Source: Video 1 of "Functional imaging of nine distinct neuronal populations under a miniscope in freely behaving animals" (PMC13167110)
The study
The authors combine head-mounted miniscope calcium imaging in mice with spectral confocal imaging through the same implanted GRIN lens, aiming to sort active medial prefrontal cortex neurons by projection target.

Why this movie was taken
It pairs behaviour with neural activity from one social memory session. Left: the arena; the tethered mouse carries the miniscope. Three mice are visible, so this is probably the day-5 test with one familiar and one novel mouse (not stated). Right: prefrontal (prelimbic) field of view. Pyramidal neurons express GCaMP6s, brighter when calcium rises. Colours are pseudocolours for the assigned retrograde label, added afterwards: dPAG, dorsal periaqueductal gray; Cla, claustrum; BLA, basolateral amygdala; NAc, nucleus accumbens; Str, striatum; LC, locus coeruleus; VTA, ventral tegmental area; lHb, lateral habenula; mPFC, contralateral prefrontal cortex; white, other. Both videos were recorded at 20 Hz; playback speed and scale bar length are not given.

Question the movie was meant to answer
Which labelled neurons are active, and when, as the mouse moves and interacts?

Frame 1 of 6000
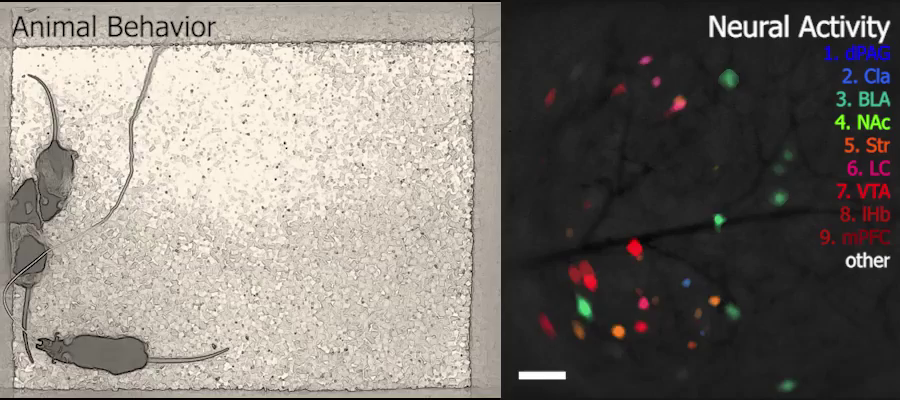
The prelimbic cortex is being recorded while its owner is apart from its partners: the tethered mouse, uniformly dark and carrying the head-mounted device, stands alone with its head to the wall, while two other mice are in contact with each other further along the same wall. Which partner is familiar cannot be told from the frame.

Prelimbic pyramidal neurons integrate inputs carrying social, emotional and memory information, and send the result to targets such as the amygdala, striatum and midbrain. Neighbouring cells can therefore feed different circuits. When one fires, calcium enters through voltage-gated channels and GCaMP6s brightens; its slow decay means a lit soma reports roughly the last second or so of spiking, not single spikes.

Two to three dozen somata stand out from a dim background, many clustered below a large, branching blood vessel that shows dark because blood absorbs light. The brightest include cells assigned to VTA and BLA, with Str-, LC- and a Cla-assigned cell among them. The classes mix on one side of the field, whereas the other side holds mostly BLA-assigned cells. Similar label shades make some VTA, lHb and mPFC assignments uncertain.

One frame cannot separate a transient from high resting fluorescence, nor link activity to behaviour. The test is whether particular classes brighten repeatedly as the mouse approaches, investigates and leaves its partners.

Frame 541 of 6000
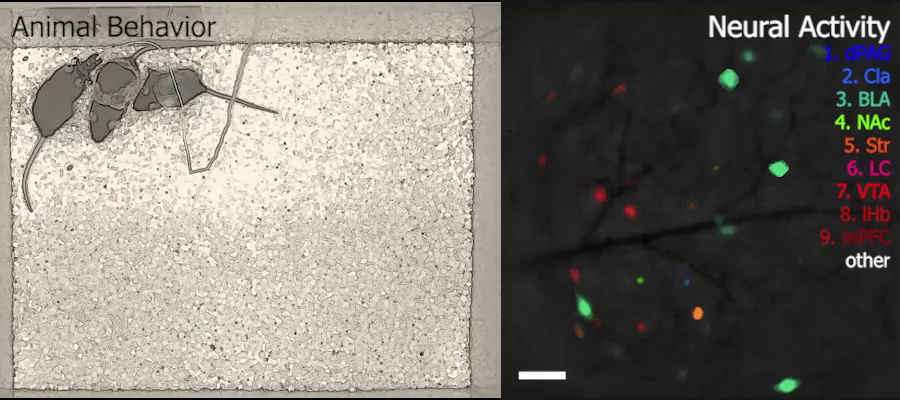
Prelimbic cortex has shifted to a different, smaller active ensemble, in which BLA-assigned cells are the brightest. Four BLA-assigned somata stand out, two of them above the vessel, with one bright Str-assigned cell. The strong VTA-assigned soma beside the vessel and most of the neighbouring cluster have dimmed, while two VTA-assigned cells above the vessel remain visible. Because cells of one class rise and fall separately, GCaMP6s is probably reporting changing synaptic input and spiking rather than a field-wide change in focus or illumination.

The ensemble has already swung widely, from 7 lit somata of about 80 while the wearer stood almost still at the start to 32 as it left a corner contact and set off across the floor. Movement is therefore a candidate for the shared drive. The wearer has since investigated a partner's hindquarters, moved away, and now returned with its snout at another rump, probably sampling identity odours; 11 cells are lit.

BLA-assigned cells were also bright while it was apart from the others, so contact alone does not explain their activity.

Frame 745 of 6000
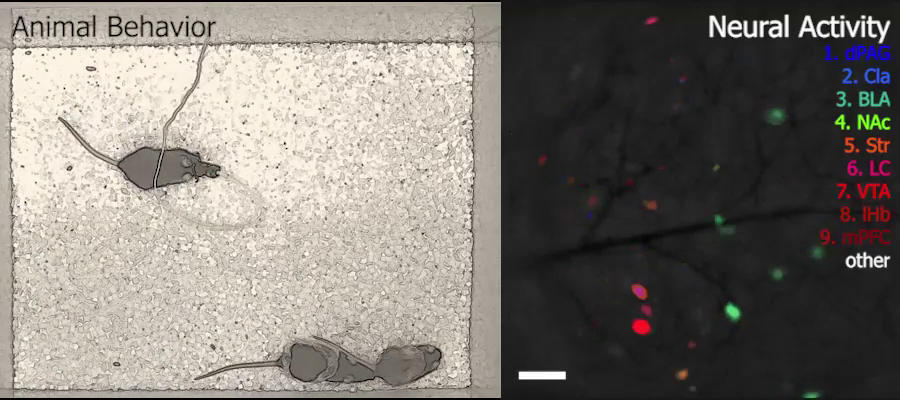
Prelimbic cortex passes through a brief, mixed recruitment as its owner moves from contact to leaving. At first the wearer stays near the corner while partners crowd behind it, one putting its snout to the wearer's hindquarters, so it is now probably being investigated. The two bright BLA-assigned cells above the vessel fade, while Str-assigned cells below it strengthen and a VTA-assigned neighbour switches on. About a dozen of 80 somata are lit during this still, crowded phase.

The ensemble is broadest, at 28 somata, as the wearer turns outward beside one partner: several Str-assigned cells are lit together with BLA-, LC-, NAc- and Cla-assigned ones. Most then dim as it walks into the open and the partners huddle at the far wall. Such a mixed burst suggests shared input, perhaps linked to turning, arousal or ending contact; walking alone did not sustain it, and one episode cannot separate these.

The VTA-assigned cell recurs across contact and separation for about 7 s if playback is real time, dimming and relighting at least twice. That is repeated firing rather than one slow GCaMP6s decay.

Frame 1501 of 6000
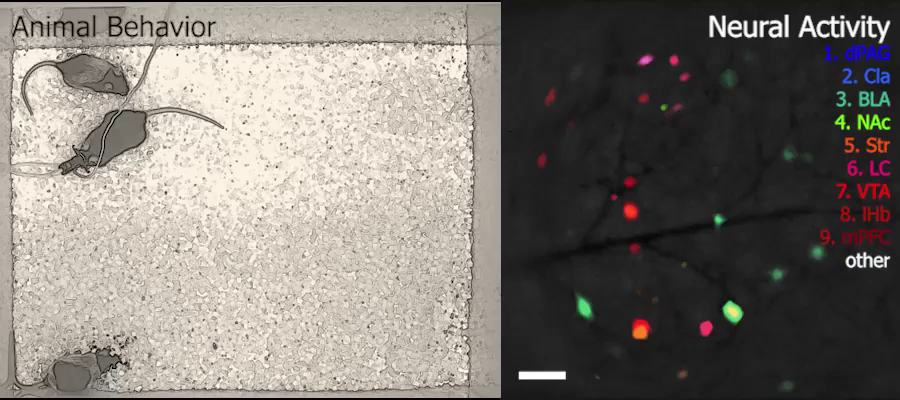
Prelimbic cortex recruits its widest mix so far as the wearer pursues a partner. The two meet head to head along a wall; as the partner runs off and the wearer turns after it into the open, 41 of about 80 somata light together, including Cla-, LC-, Str-, VTA- and many right-hand BLA-assigned cells. Smaller broad bursts, of about 33 cells, come as it sets off across the floor toward partners in the opposite corner. Ending contact is therefore not needed; approach, locomotion or arousal could supply the shared drive.

Contact itself has no fixed signature. With the wearer's snout at one partner in a corner, the ensemble contracts to about ten cells and a VTA-assigned cell above the vessel is bright; when it catches the pursued partner, BLA-assigned cells on both sides of the field are still lit. The difference could reflect movement, partner identity, who initiates, or internal state. As the wearer turns away, the right-hand BLA-assigned cells fade over the next 2–3 s, if playback is real time.

Stillness without contact also narrows the set: the wearer stands near a wall with seven cells lit just before the pursuit. Even the most persistent BLA-assigned soma below the vessel goes dark then, so it reports sustained firing rather than a high baseline. The long-lit VTA-assigned spot now looks Str-like; since labels are fixed, an overlapping neighbour has probably become the brighter cell.

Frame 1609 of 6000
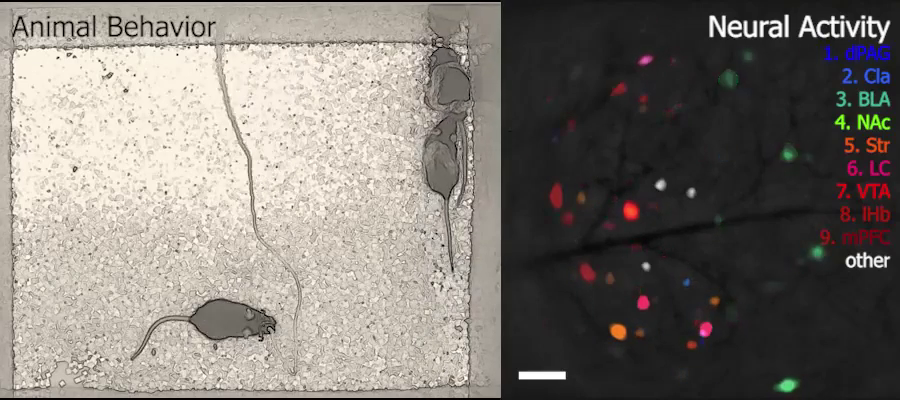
Prelimbic cortex contracts and then broadens without the wearer touching a partner. The wearer leaves the corner and moves along the wall and into the open, with a partner trailing behind it. It then holds its position as that partner crosses in front of its head and runs off. During this pause the active set shrinks to a few cells, and a BLA-assigned soma at the field's edge switches on.

As the wearer advances toward the partners, now together in the far corner, Str-, LC-, VTA-, Cla- and BLA-assigned cells light with several unlabelled ones. This second broad burst before contact favours approach, locomotor onset or arousal as the shared drive. The wearer then stops advancing, the partners move away along the wall, and the burst thins.

Both bright BLA-assigned cells below the vessel are now dark, so the persistent signal noted earlier was probably sustained firing, not fixed high baseline. The VTA-assigned cell above the vessel that brightened at contact goes dark, then relights while the wearer is alone, so it is not contact-specific.

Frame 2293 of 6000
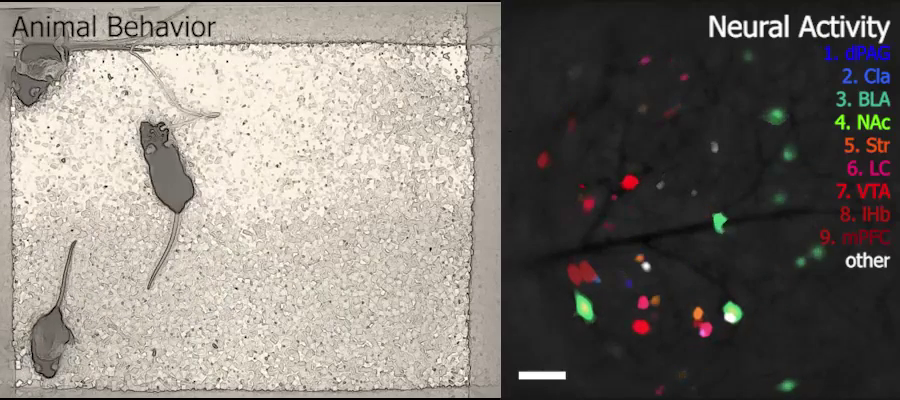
Prelimbic cortex keeps a few BLA-assigned cells active across changes in behaviour while the rest of the ensemble swells and shrinks. One relights below the vessel while the wearer is apart from its partners, then stays bright as the wearer turns, stands alone in a corner, is sniffed near the tail base, huddles and walks away. The one beside the vessel joins once the wearer sits in the corner and stays lit, and another below the vessel returns by the sniffing episode. If playback is real time, the first is lit for about 33 s without a gap, so repeated firing is likely. This may track a lasting internal or social state; contact is not required. BLA-assigned cells farther right flare and fade meanwhile, so the class does not act as a unit.

The broadest mixes, 35 to 38 of about 80 somata, come as the wearer runs or turns in the open; as it enters the corner and sits, the set falls to 12–16. While a partner sniffs the wearer, Str-, LC-, VTA- and Cla-assigned cells are also lit, so a broad mix can accompany received contact.

Two neighbouring VTA-assigned somata above the vessel are driven differently: the upper is lit for long stretches, and the lower flares only briefly, sometimes when the upper is dark and once, in the huddle, alongside it.

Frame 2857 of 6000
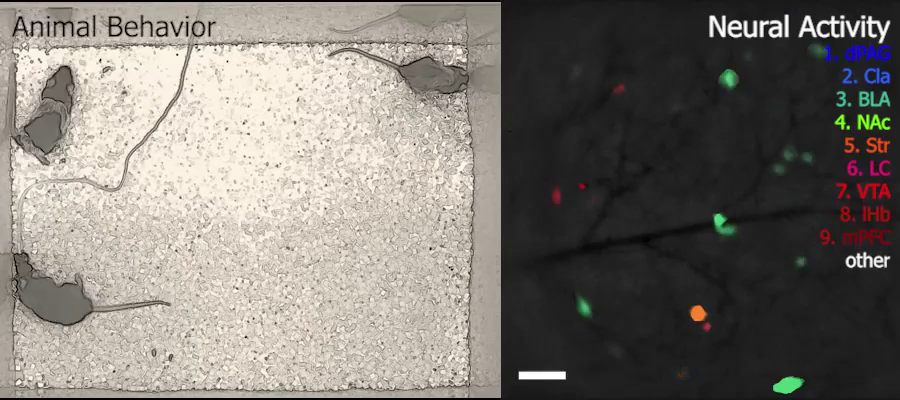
Prelimbic cortex swings between a narrow set and a broad mix that tracks the wearer's movement better than touch. Sitting almost still near a wall, the wearer has few bright cells, led by a BLA-assigned soma at the field's lower edge with two or three Str-assigned cells. A partner comes to nose its flank, yet only 5 to 15 of about 80 somata are lit for the first 2 s, if playback is real time. The mix then jumps to 31–37, with VTA-, LC-, Str- and more BLA-assigned cells, as the wearer shifts and walks off while the third mouse arrives. It stays moderately broad in the open and contracts to six at the next wall, even as a partner noses the stationary wearer there.

The edge BLA-assigned cell stays bright through stillness and this contact, then dims once the wearer travels and recovers near the wall. The one beside the vessel has already gone dark during the nosing, so the two do not simply share an input. The edge cell and its Str-assigned companions may belong to a set recruited at rest.

The BLA-assigned set described earlier does not hold together: one cell below the vessel fades and returns, another goes dark. That weakens a single lasting state, and suggests intermittent recruitment of individual cells.

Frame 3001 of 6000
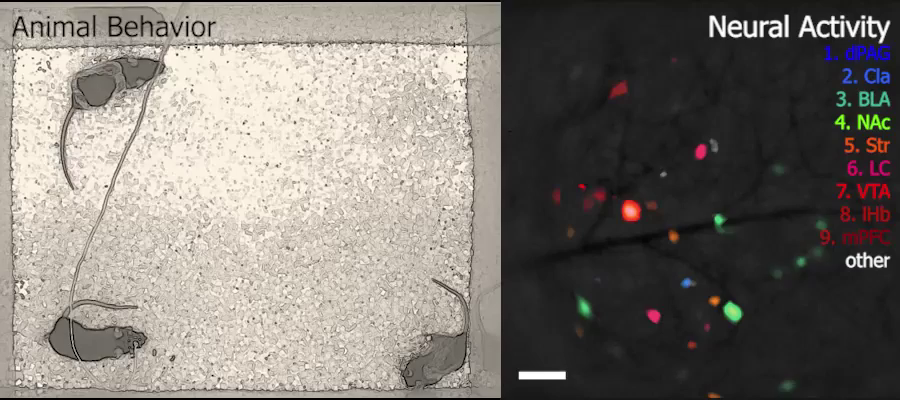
Prelimbic cortex stays narrow while its owner stays in place, and widens when it turns. The wearer remains nearly motionless at the wall for most of this interval with 8 to 16 of about 80 somata lit. A VTA-assigned cell on the left above the vessel first flares nearly alone; about a second later, if playback is real time, two other VTA-assigned cells, with LC-, Str-, Cla- and BLA-assigned ones, light together as the partners meet in the far corner. This is a real change without walking or contact, so attention to the partners, internal arousal or a small postural shift could drive it. It is small, however, far below the thirty or more cells lit during earlier runs.

The widest mix, 23 cells, comes as the wearer turns from the wall and a partner reaches it; it thins again within about a second.

The three VTA-assigned cells above the vessel differ: the left one marks the narrow states, the lower joins both rises, and the upper only the first. That suggests different inputs within one class.

The edge BLA-assigned cell stays lit through the stillness and fades as the wearer turns away, although it is still near a wall, while the vessel-side one stays lit. This weakens wall proximity and fits an association with immobility.

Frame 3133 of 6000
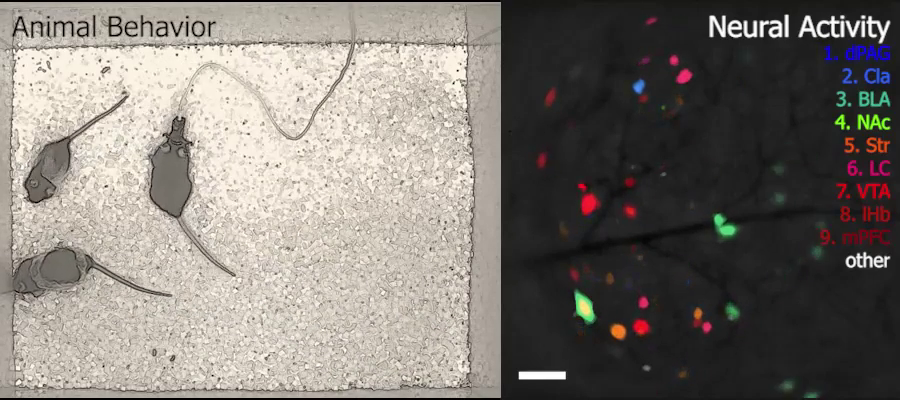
Prelimbic cortex cycles through several ensembles within one bout of social pursuit. The wearer crosses to a partner at the wall as right-hand BLA-assigned cells flare. The mix broadens to 28 of about 80 somata with that pair in the corner and as they leave it, then contracts sharply to seven as the wearer pushes its snout in behind both partners in another corner. It jumps back to 29 within about half a second, if playback is real time, as the wearer moves while all three are still close, and stays broad as it follows the partners out. Snout contact thus accompanies both states, strengthening the view that contact alone has no fixed signature.

A VTA-assigned cell below the vessel lights on approach but goes dark at the contraction and relights afterwards, so it follows the ensemble rather than a steady engagement with the partners.

Two neighbouring dPAG-assigned cells behave differently: they are among the few lit during the three-animal contraction, one of them from the approach onward, and both have faded by the time the wearer turns away. The dPAG is known for defensive control, but one episode cannot show that role here.

As the wearer turns away, the left VTA-assigned cell above the vessel and the upper one brighten beside the lower one, along with LC- and Cla-assigned cells.

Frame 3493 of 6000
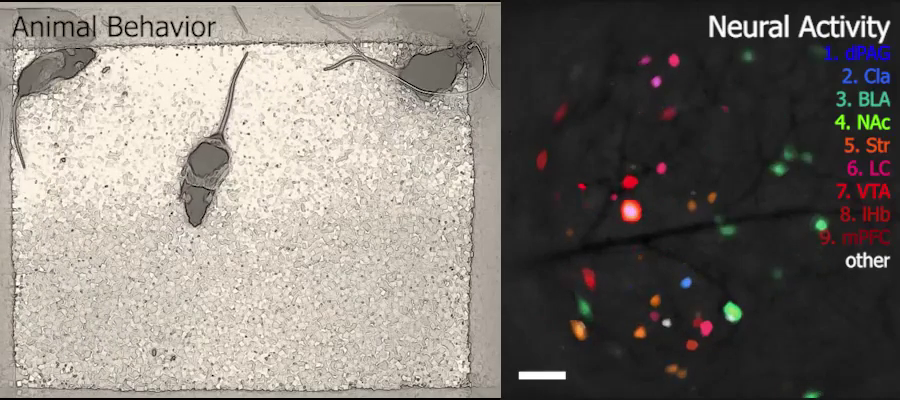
Prelimbic cortex collapses to a narrow ensemble and recovers within a run of contacts. While the wearer crosses to a partner beside the wall, a mix of VTA-, LC-, Str- and BLA-assigned cells is lit. Once all three animals crowd into a corner and stop, most go dark, leaving eight or nine of about 80 somata: mainly the edge and two other BLA-assigned cells, two Str-assigned cells and a VTA-assigned cell. The mix reaches 32 as the wearer walks away alone and is broad again as it noses a partner's rump. An earlier crowded-corner contact also coincided with contraction, so reduced movement, withdrawn arousal drive or local inhibition might contribute.

The VTA-assigned cell below the vessel is dark in the huddle, as it was in the earlier contraction.

In the opposite corner the mix thins to about eleven cells beside a partner, although the wearer has only just crossed the arena to get there. It rebuilds fully, to about 30, after that partner leaves and the wearer turns in the corner. The lower VTA-assigned neighbour above the vessel, lit at the rump contact, is bright again with the wearer alone, so it is not contact-specific.

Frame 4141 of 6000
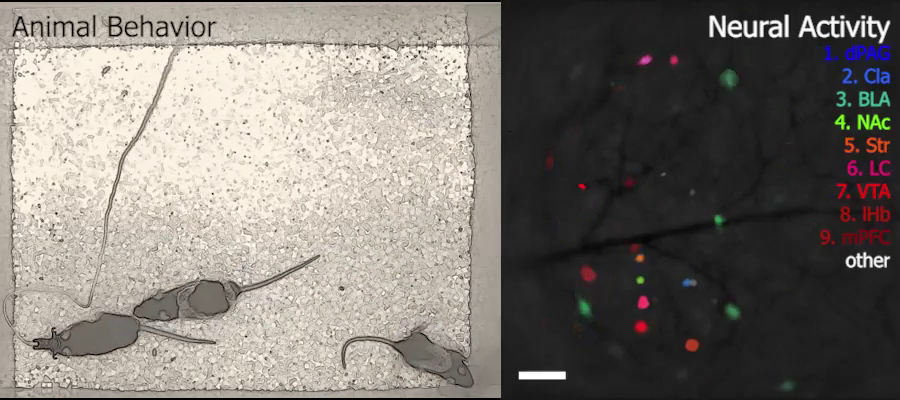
Prelimbic cortex makes its largest swings yet, and they follow its owner's movement. The set falls to five of about 80 somata while the wearer sits crowded in a corner, leaving a left-hand VTA-assigned cell, two BLA- and two Str-assigned ones. It stays modest as the wearer later stands still at a wall, then rises within about a second, if playback is real time, to 42 cells of every assigned class as the wearer wheels round and dashes across the arena toward its partners. This is the widest mix so far.

The cycle then repeats without contact. Sitting motionless and alone on the open floor, the wearer has only five to seven cells lit, among them the edge BLA-assigned cell and two Str-assigned ones; as it sets off again, 34 light together. A crowded corner and a solitary pause thus give nearly the same narrow set, so stillness, or the low arousal that goes with it, is a better common factor than touch. The drive itself is not visible.

The rule is not strict: as a partner follows with its snout at the walking wearer's hindquarters, only 11 to 13 cells are lit. Being followed or a fall in arousal might offset movement.

The most persistent BLA-assigned cell below the vessel is lit for about 15 s across solitude, running and contact, then goes dark during the solitary pause, again indicating firing that tracks behaviour rather than a fixed baseline.

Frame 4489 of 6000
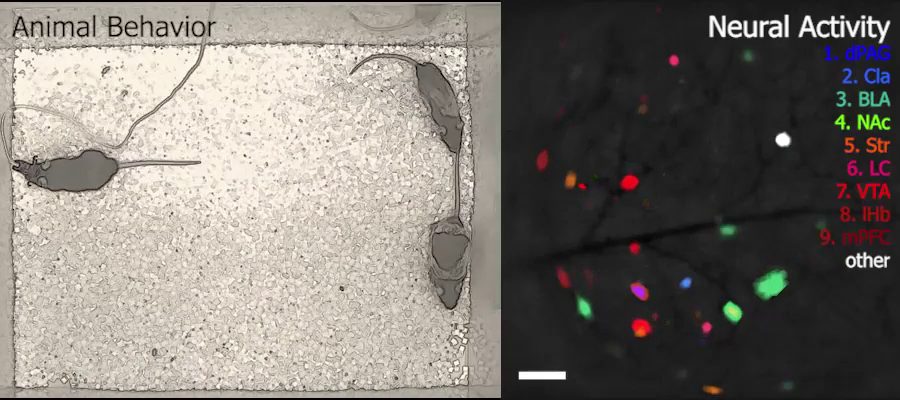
Prelimbic cortex reaches its broadest mix without contact again. While all three animals crowd into a corner, right-hand BLA-assigned cells flare alongside VTA-, LC- and Str-assigned ones, so such crowding does not always collapse the ensemble; 14 to 20 of about 80 somata stay lit. Once the wearer is alone in the open, more Str- and VTA-assigned cells join, giving 26, then the mix thins to eight as it moves along the wall close to a partner. It recovers to about 20 as the wearer crosses the floor again. Changing arousal or locomotor drive remains plausible.

The upper VTA-assigned cell above the vessel is lit in the crossings before and after the corner crowding, goes dark for the middle of the interval, and relights only at the end. The left one flares briefly, once with the wearer alone at a wall, and the lower is silent throughout. The three are again recruited separately.

One large right-hand BLA-assigned cell flares several times, in the open as well as at a wall, so place alone does not recruit it. A different BLA-assigned cell below the vessel stays lit for about 17 s if playback is real time, dimming only once while the wearer pauses, which suggests repeated firing across contact and solitude.

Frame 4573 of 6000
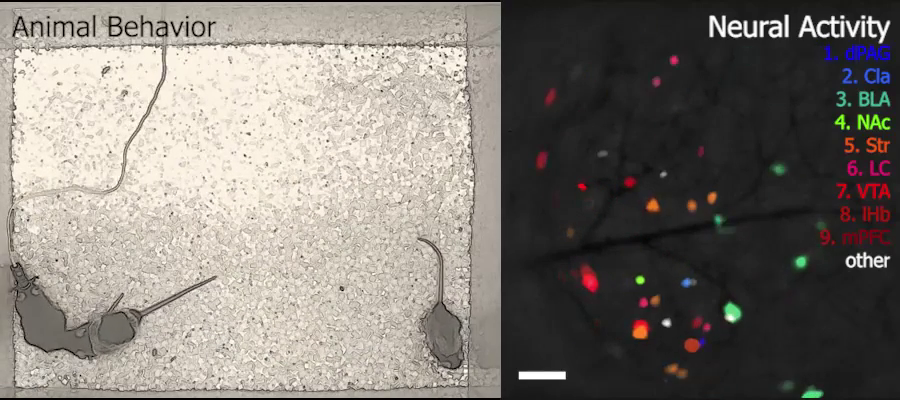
Prelimbic cortex narrows as the wearer leaves the wall alone, and stays subdued as it meets a partner snout to snout, with mainly BLA-, Cla- and Str-assigned cells standing out. It broadens, from 11 to 23 of about 80 somata, once the partner noses its flank and both turn in the open: VTA-, LC-, Str- and BLA-assigned cells brighten. Walking or facial contact alone does not suffice; being investigated, turning or rising arousal might supply the added drive.

The upper and left VTA-assigned cells above the vessel are bright together during that turn, so their activity can coincide, though slow GCaMP6s decay may create some overlap.

The partner follows at the wearer's rear into a corner and along the wall. There the mix changes rather than collapsing: Str-assigned cells appear above the vessel and a NAc-assigned cell below it. The large right-hand BLA-assigned cell relights in the corner but is dark with the wearer's head at the wall, so wall investigation does not reliably recruit it. Another BLA-assigned cell below the vessel stays lit almost throughout, suggesting repeated firing across solitude and contact.

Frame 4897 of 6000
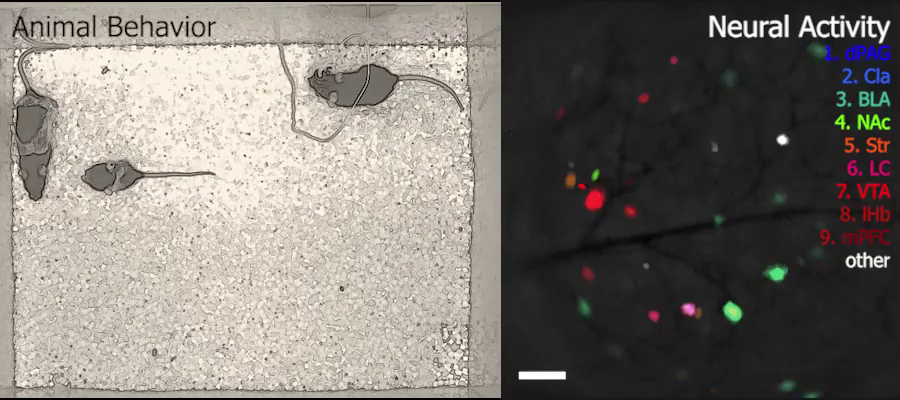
Prelimbic cortex shifts from a broad mix to a narrow ensemble across repeated encounters. A mixed set thins to 15 of about 80 somata as the wearer moves out from the wall with a partner at its rear, then broadens to 27 as it runs with that partner following and stays broad as the partner noses its hindquarters at the far wall, with VTA-, Str-, LC-, BLA- and Cla-assigned cells lit. It contracts to 11 near a partner at the opposite wall and to nine or fewer as the wearer moves apart, so partner presence alone cannot explain the change. Falling arousal or local inhibition is possible.

The VTA-assigned cells above the vessel differ again: the upper is lit in most broader states, while the left one flares around the contraction, dims, and relights once the wearer is apart. The lower, long silent, also relights faintly then. Different inputs probably drive them.

An LC-assigned cell above the vessel is lit through most of these changes, including the contraction, and one below the vessel recurs with short gaps. They probably fire repeatedly, partly independently of the broad bursts. The BLA-assigned cell below the vessel that had stayed lit fades, flares, goes dark and returns, again indicating intermittent recruitment.

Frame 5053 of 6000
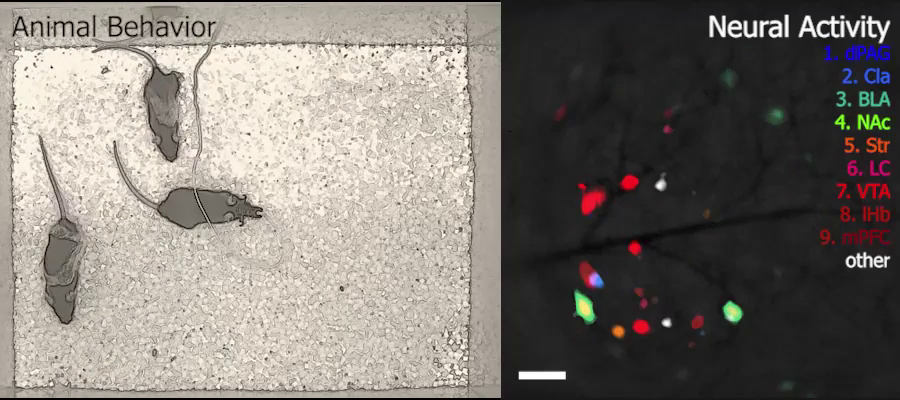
Prelimbic cortex partly broadens, collapses and rebuilds as its owner leaves a wall, visits a corner alone and rejoins its partners. As the wearer crosses the open, VTA-, LC-, Str-, Cla- and BLA-assigned cells light together, 16 to 18 of about 80 somata. The mix fluctuates as it turns along the opposite side and is down to nine with the wearer alone and head down in the corner, where Str-, LC-, Cla- and edge BLA-assigned cells remain. It reaches 21 as the wearer heads back to the partners, before touching them, and stays near 20 as it meets one nose to nose. It then eases to about 14 while a partner presses against its flank, so touch does not add to the recruitment.

A recurring subset broadly follows this cycle: a VTA-assigned cell at the vessel and two BLA-assigned cells below it weaken or go dark, then return, with the upper VTA-assigned cell lit for most of the active phases. Shared input is likely, perhaps tied to locomotion, open space or arousal. A lower-left Str-assigned cell instead stays lit into the collapse, so the drop is selective rather than field-wide.

The left VTA-assigned cell above the vessel is dark in the sparse corner state and bright beside the upper one at the end, so it does not mark narrow states only.

